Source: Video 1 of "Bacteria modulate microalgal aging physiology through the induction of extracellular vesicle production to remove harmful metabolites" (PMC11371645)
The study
The authors grow the bloom-forming diatom Coscinodiscus radiatus until silicate runs out and division stops, then give the cells fresh medium. They compare 'young' (dividing, light yellow) with 'old' (non-dividing, usually dark brown, more than 14 days in culture) cells, with or without bacteria, and study their growth, metabolites and extracellular vesicles.

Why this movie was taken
It is a direct time-lapse of old cells, cited where the paper describes old cells put into fresh medium. The caption does not state the medium or whether bacteria had been reduced, so these are unsure. One panel, apparently bright-field colour images with no stain described; brown is the cells' own pigmentation. A Leica DM2500 with a x4 objective is described for such videos, in auto-exposure mode, so background brightness may shift. One frame every 20 min, 55 frames, about 18 h. No clock or scale bar visible.

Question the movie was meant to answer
Do old cells release vesicles during the recording, and if so, which cells, when, and what becomes of the vesicles?

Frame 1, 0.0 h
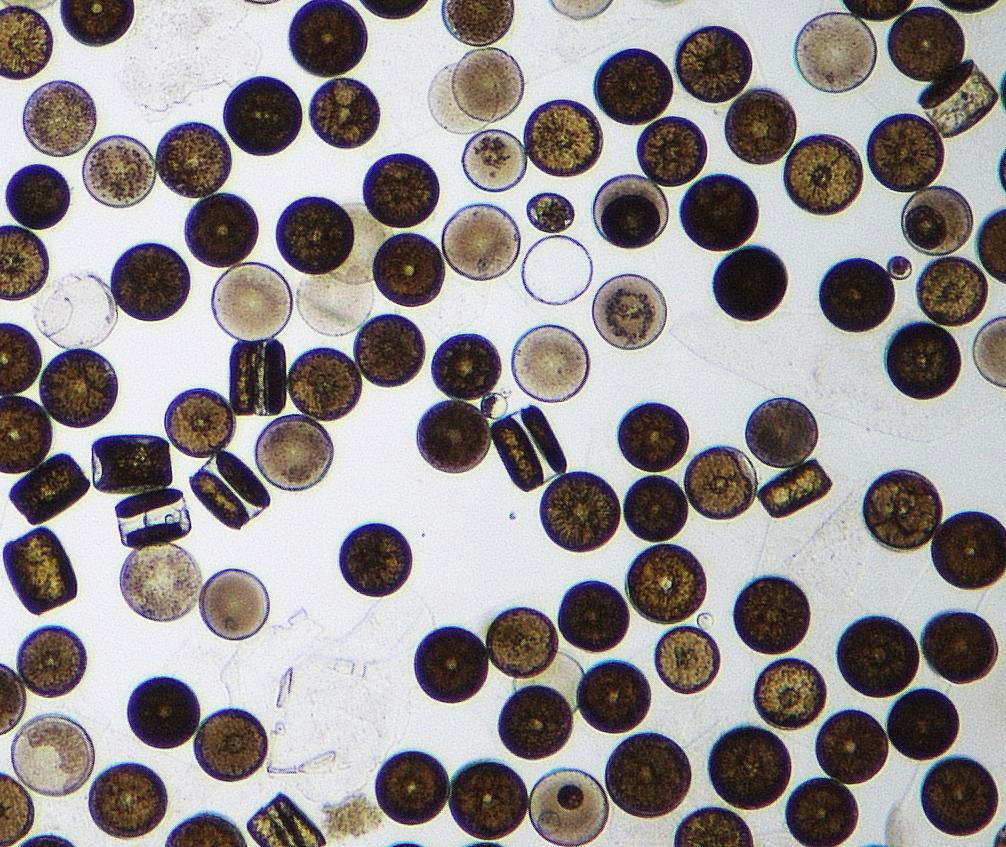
Each disc is a single *Coscinodiscus radiatus* cell, a protoplast in a silica frustule of two valves joined by girdle bands. Cells lying flat show the round valve face, and those on edge look like short drums. In centric diatoms like this, a large vacuole presses a thin cytoplasm packed with small plastids against the wall, and fucoxanthin with chlorophyll makes them brown. New valves require silicic acid, so its exhaustion halts division while metabolism can continue. The movie asks whether such aged cells shed vesicles.

The population is already mixed. Most cells are densely pigmented, as expected of old cells, and many show plastids radiating from a paler centre, probably cytoplasmic strands around the nucleus. Others are pale with sparse plastids. In several, the protoplast has contracted into a dark ball inside an intact frustule, suggesting dying cells, and clear shells mark cells already lost. Some drums hold two pigmented masses against opposite valves with a clear gap between; this could be a completed or stalled division, or simply plastids gathered at the valves.

A few small round bodies, clear or pigmented, already lie beside cells. They may be earlier-released vesicles or remnants of lysed cells; one frame cannot show their origin.

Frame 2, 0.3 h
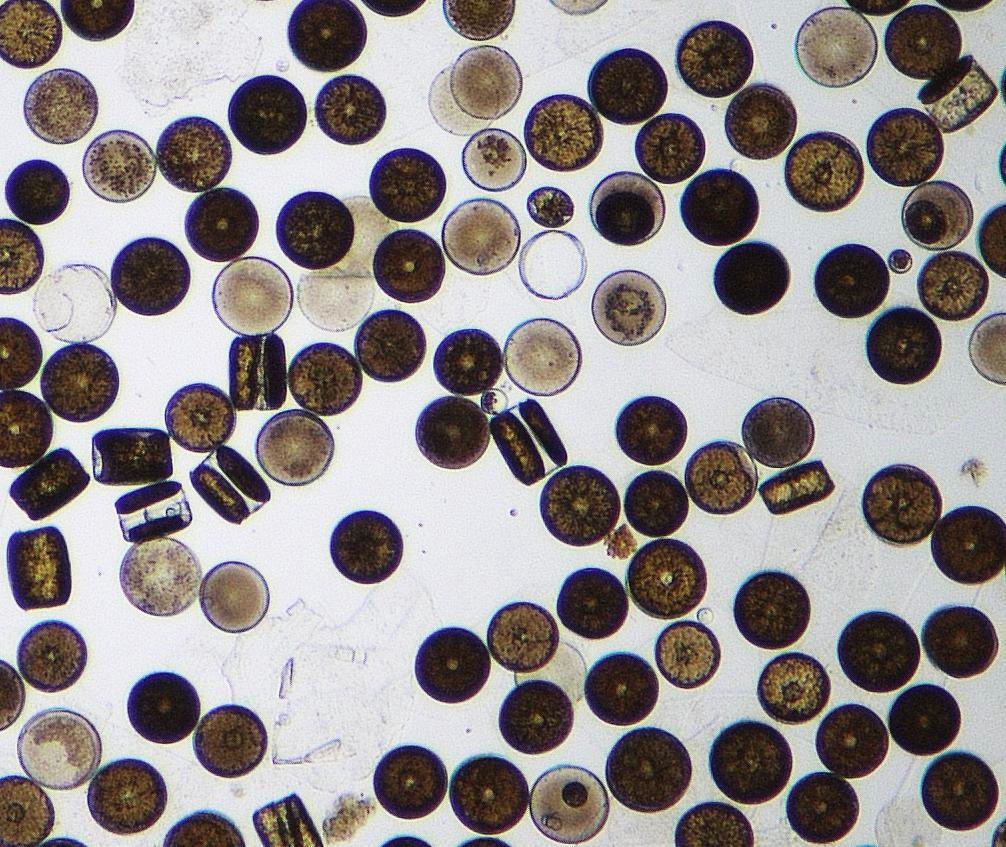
The living cells are rearranging their interiors, but none can yet be caught releasing a vesicle. In one dark cell near the upper left, rounded paler patches at 0.0 h have given way to an even radial plastid pattern, and the dark furrows in a cell at the right have shifted. Both changes probably reflect plastids and cytoplasm moving around the vacuole, although a body lying over the first cell could have drifted off.

A ragged, granular brown clump now sits between pigmented cells right of centre, where the medium was clear. Its colour and texture suggest plastid-rich material, but it lacks the smooth boundary expected of a membrane-bound vesicle. Neither neighbour has visibly lost pigment or contracted, so it may be expelled cytoplasm or drifting debris, especially as whole cells also shift slightly.

The small round bodies seen earlier persist beside their neighbours with little change, so they last at least 20 minutes. The contracted protoplasts also remain enclosed in their frustules.

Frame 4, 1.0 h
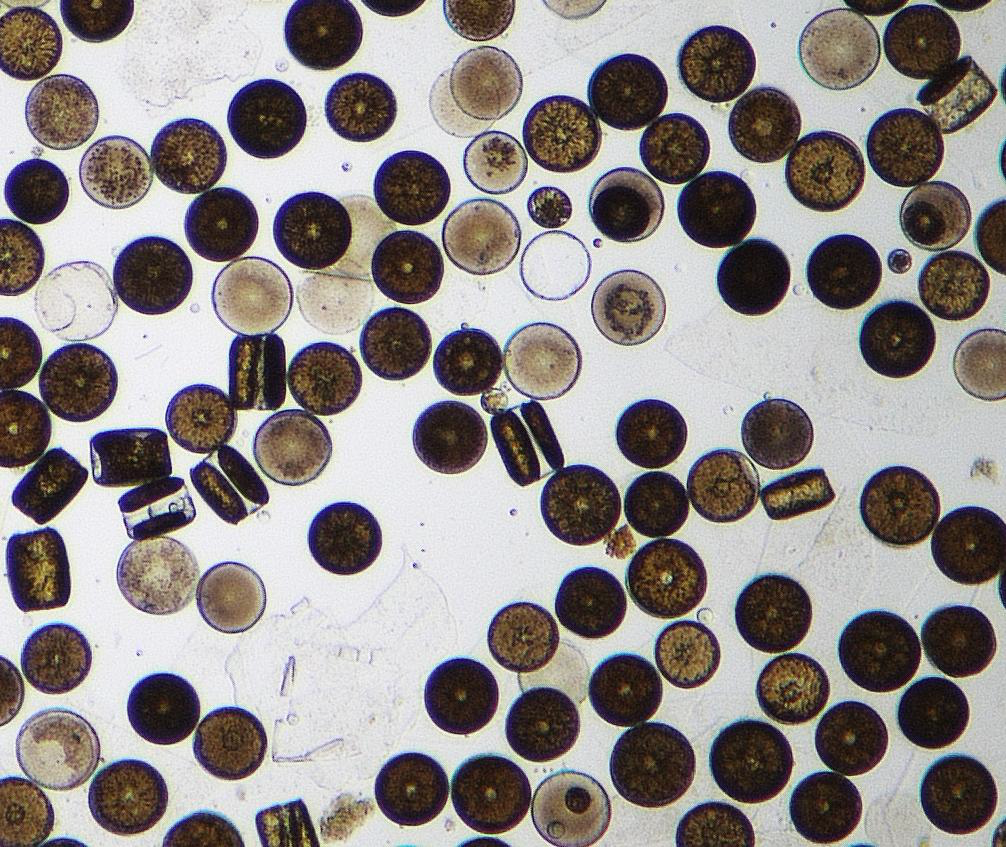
Some aged cells may now be shedding small vesicles, although no bud is caught attached to its parent. By 0.7 h a tiny round body sits at the rim of the dark cell just above the drum in mid-field, and another lies beside a very dark cell on the right. Both places looked clear at 0.3 h, and both bodies are still there at 1.0 h. Their smooth outline and contact with pigmented cells would fit membrane blebs leaving through a gap in the frustule, perhaps between girdle bands. Drift could also deliver them, since cells and loose particles are moving. Neither neighbour visibly pales or shrinks, so any loss would be small.

The older granular body beside that drum looks browner and more evenly filled, probably because its plastid-like contents have spread or turned. The ragged clump keeps its irregular shape, showing neither rounding nor dispersal. Contracted protoplasts remain enclosed, and no new cell visibly collapses.

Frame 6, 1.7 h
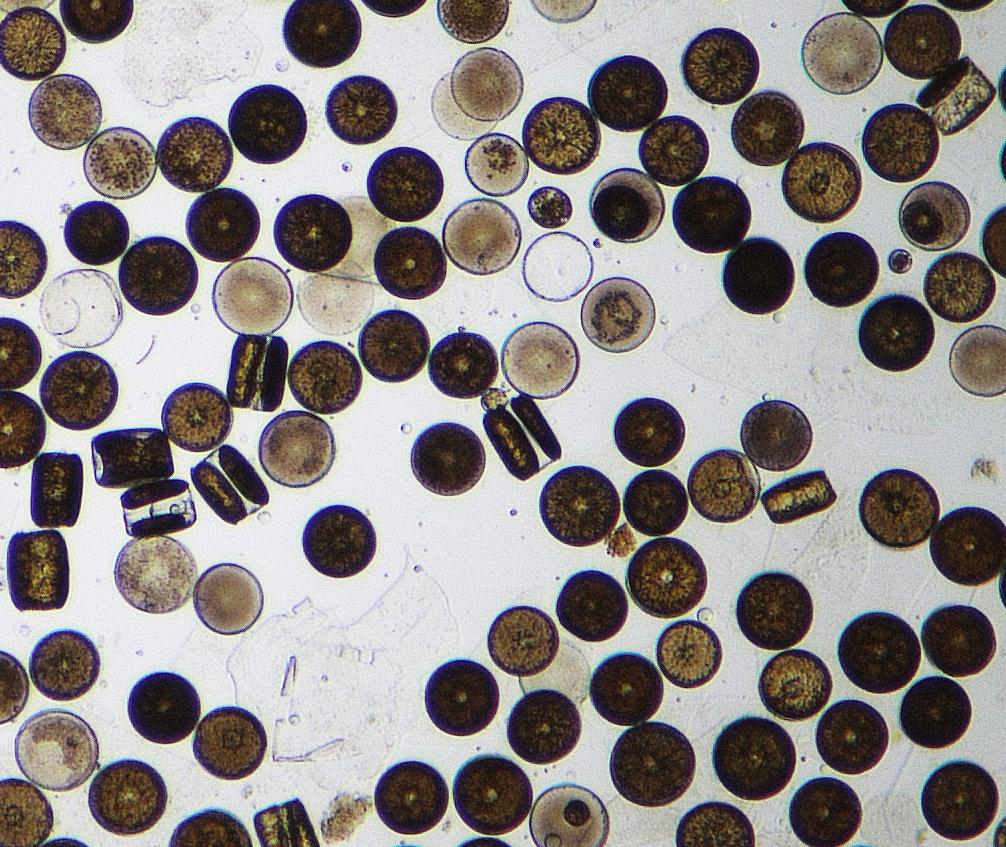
The aged cells still show no budding I can follow, but one clear vesicle-like body has newly appeared beside the dark cell left of the mid-field drum. It was not visible at 1.0 h, is present by 1.3 h and remains at 1.7 h. It has no obvious plastids, so if released it probably carried membrane and vacuolar or cytoplasmic fluid. The neighbour keeps its pigment and size, and because that cell has also moved, the body could equally have drifted in or been uncovered.

The older granular body above the drum stays round as the drum shifts against it, and its plastid-like granules only change position inside the clear outline. It has probably turned or been nudged, and its membrane holds.

A granular clump travels with the very dark cell at upper left as that cell moves, so it is probably stuck to the frustule. Contracted protoplasts remain enclosed, and no new collapse or lysis is visible.

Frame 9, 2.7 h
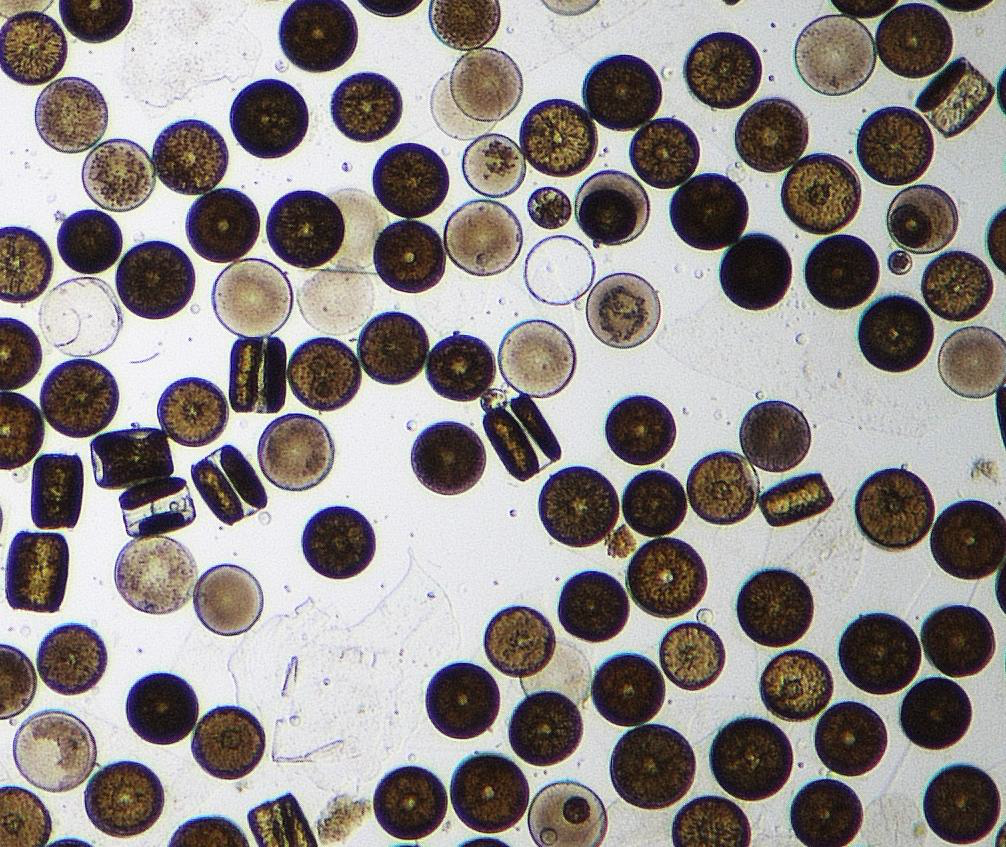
The aged cells release no vesicle that I can follow in this hour, and the bodies already outside them persist. The clear body beside the dark cell left of the mid-field drum keeps its smooth round outline through 2.7 h, so it has lasted well over an hour without visibly bursting, swelling or moving off. If it is a vesicle, its membrane is fairly stable, and it probably stays near its source for want of flow or because it sticks to something. The granular body wedged above the drum also remains round.

At upper right, a faint round body against a dark cell, facing the golden cell, becomes distinct and looks larger by 2.7 h. It probably takes up fluid, although a small focus change at about 2.3 h may account for part of this.

The ragged clump keeps its form. In the pale cell with a plastid ring, the ring keeps its pattern and only tilts briefly. Contracted protoplasts stay within their frustules. Tiny specks newly at a few cell rims could be drifting particles; no neighbouring cell visibly loses pigment.

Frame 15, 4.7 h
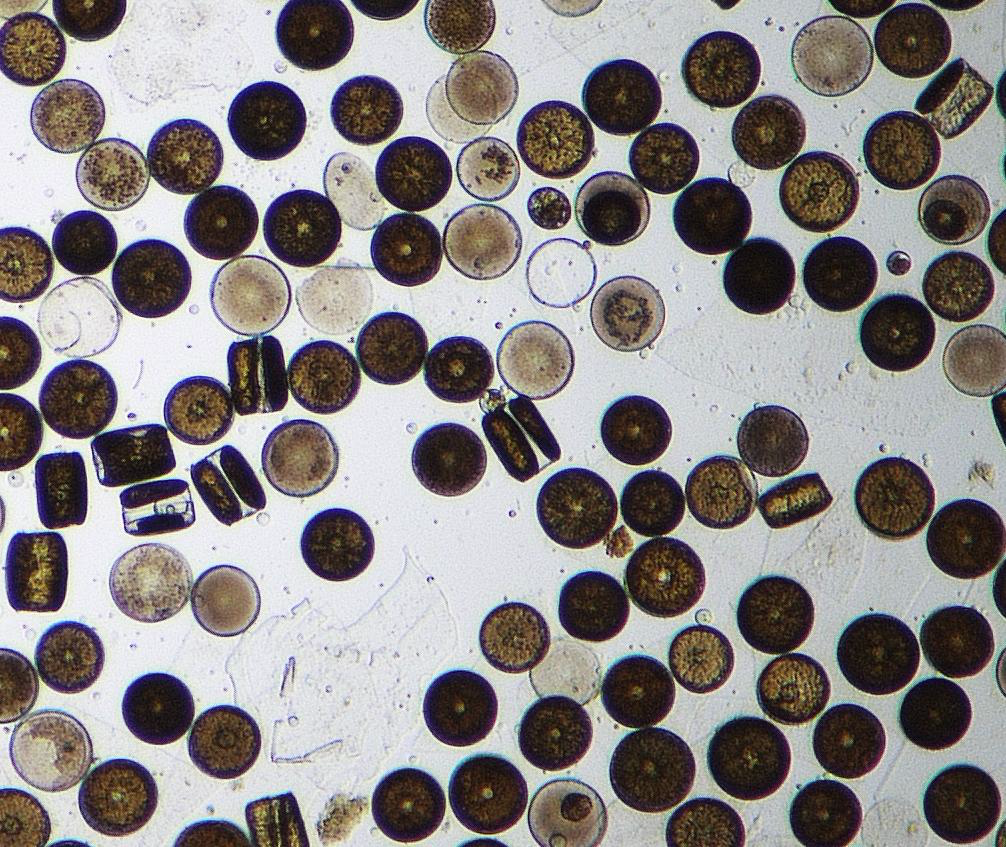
The very dark cells now look like the best candidates for releasing vesicles. By 4.0 h, clear, thin-walled bodies gather in the gap between two of them at upper right, where the medium looked nearly empty at 2.7 h, and the cluster is larger by 4.7 h. A second, single clear body, lodged between the adjoining dark cell and its browner neighbour, grows in place to about a third of a cell diameter by 4.7 h and acquires faint internal compartments. Enlargement in place fits blebs taking up fluid or small vesicles merging better than drift, though no attachment to a parent is visible. The bodies contain no obvious plastids and the neighbours stay dark and intact, so any loss is probably membrane and fluid rather than lysis.

The free pigmented body nearby shows more or less of its clear rim from frame to frame, probably by turning. The oval seen from 3.3 h at upper left is an empty frustule tilting, not a vesicle.

The contracted protoplast near the lower edge has begun to swell, from about 33% of its frustule's diameter at the start to 38% now, and its edge turns granular.

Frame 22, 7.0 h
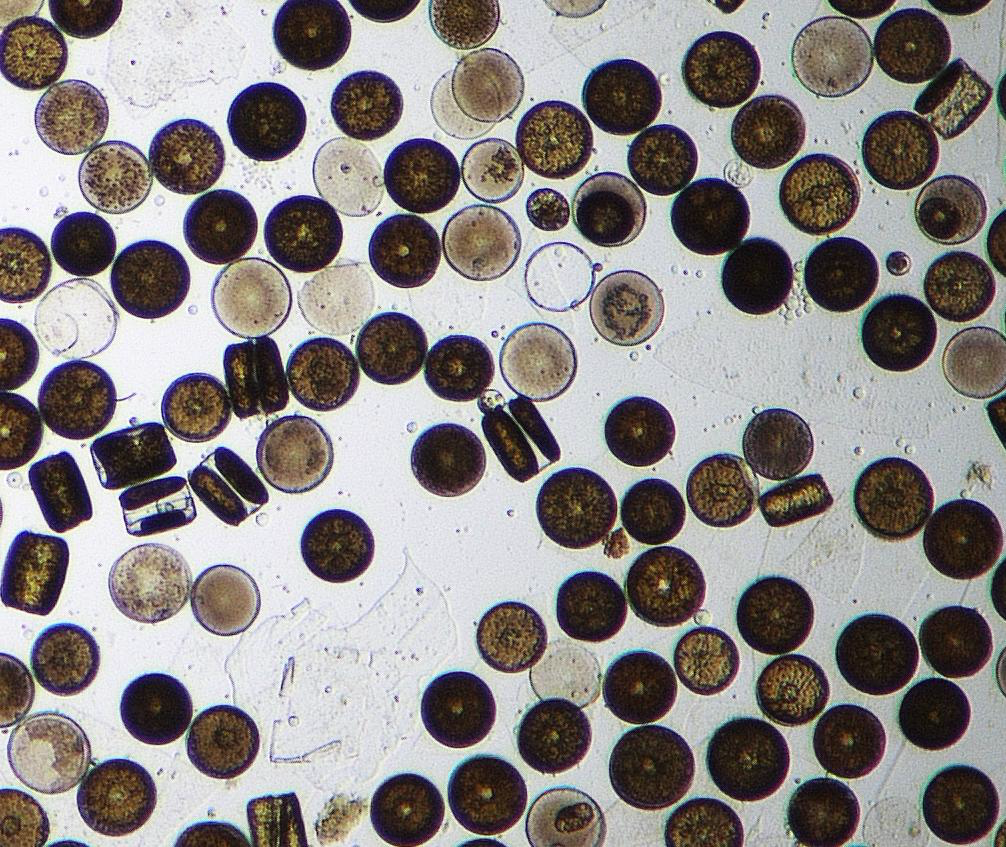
The strongest release candidate, the pocket between the very dark cells at upper right, becomes more active. The clear bodies there multiply from a sparse group at 4.7 h into a string of small, smooth-edged spheres, most abruptly between 6.0 and 6.7 h. The bordering cells stay dark and uncollapsed, so they are probably releasing membrane-bounded fluid in small repeated portions without lysing. Fragmentation of larger bodies, or drift into a sheltered gap, could also add to the number, and still no bud is seen attached to a parent.

A second site opens at 6.7 h: small granular bodies protrude from the seam of the paired drum at left, between its two pigmented halves, which still lie almost parallel. Material is therefore leaving there through a gap between silica parts.

The single clear body near the golden cell enlarges slightly and looks foamier. The pale shell at upper left turns from oval to round, confirming a tilting empty frustule. The contracted protoplast near the lower edge swells and lengthens, its dense contents loosening into granules, so it is enlarging within its frustule.

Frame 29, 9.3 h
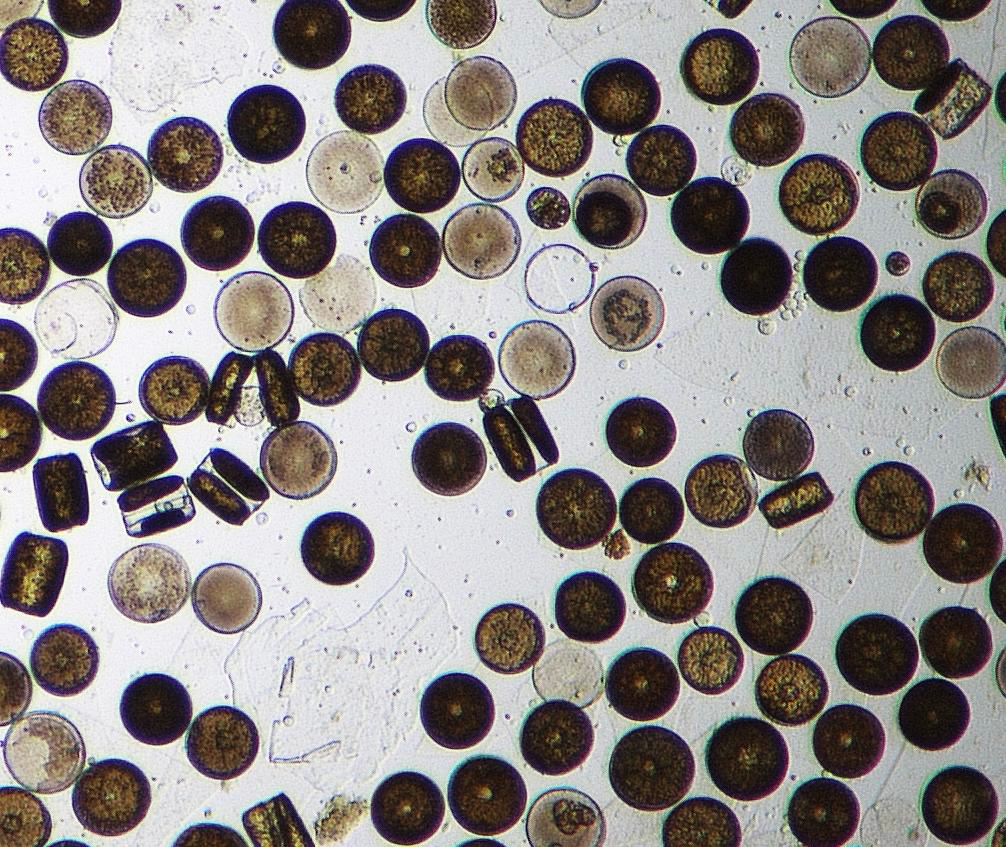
The paired drum at left now gives the clearest sign of release so far: a large, pale vesicle-like body swells out between its two pigmented halves. The small bodies already at the seam at 7.0 h persist to 7.7 h while the halves lie almost parallel. By 8.0 h the halves splay apart at one end around pale granular material, which is a distinct body by 8.7 h and larger still at 9.3 h, as the golden neighbour is displaced outward. Growth in place, wedged between the halves, argues against drift. Both halves keep their pigment, so the body probably holds mostly fluid and some cytoplasm rather than most of the plastids. The halves are probably sibling cells, though a single frustule opening at its girdle is possible, and which half supplies the membrane is unclear.

The vesicle cluster between the very dark cells persists, and at 8.0 h a larger body, absent at 7.7 h, appears against the lower rim of one of them. By 9.3 h a small clear cluster also hangs beneath a dark cell at upper middle.

Near the lower edge, the contracted protoplast becomes lobed but is larger, about half its frustule's diameter. It is probably taking up water unevenly.

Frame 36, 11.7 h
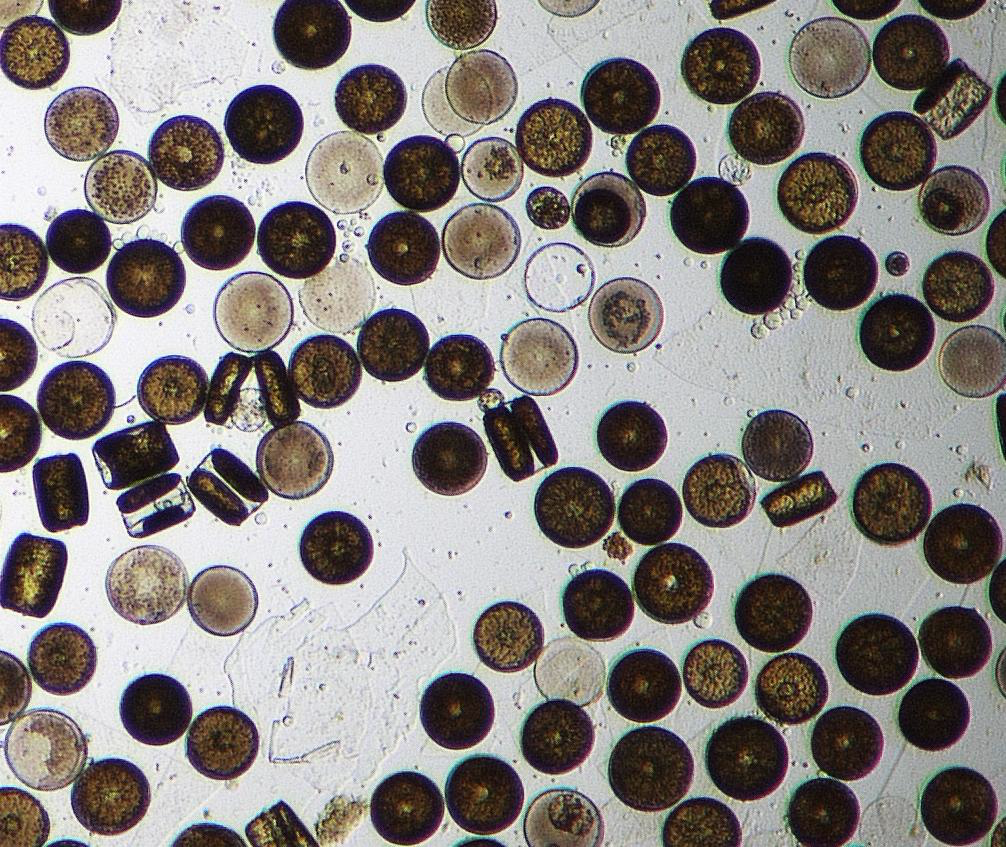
Release now spreads across several dark, intact cells, and one discharge is sudden. At upper left, the rim of a dark cell is clean at 10.7 h and by 11.0 h carries a row of small clear spheres along its upper side, with another at its shoulder. So many bodies along one rim within 20 minutes fits a burst of blebbing from that cell far better than drift. A clear, smooth body appears just as abruptly, between 9.7 and 10.0 h, between a dark cell and the pale cell with clumped plastids. Small spheres also sit by 10.7 h on the dark cell below the ragged clump. These cells stay pigmented, arguing against lysis, but no attached bud is resolved.

The clear body near the large cell right of centre keeps its size; its golden neighbour moves off and exposes it. The foamy body between the splayed drum halves grows only slightly, so its fast expansion has probably ended. Below the very dark cells, a second large vesicle lies against the first from 11.0 h.

The contracted protoplast near the lower edge keeps enlarging and becomes loosely granular, so swelling explains it better than turning or fragmentation.

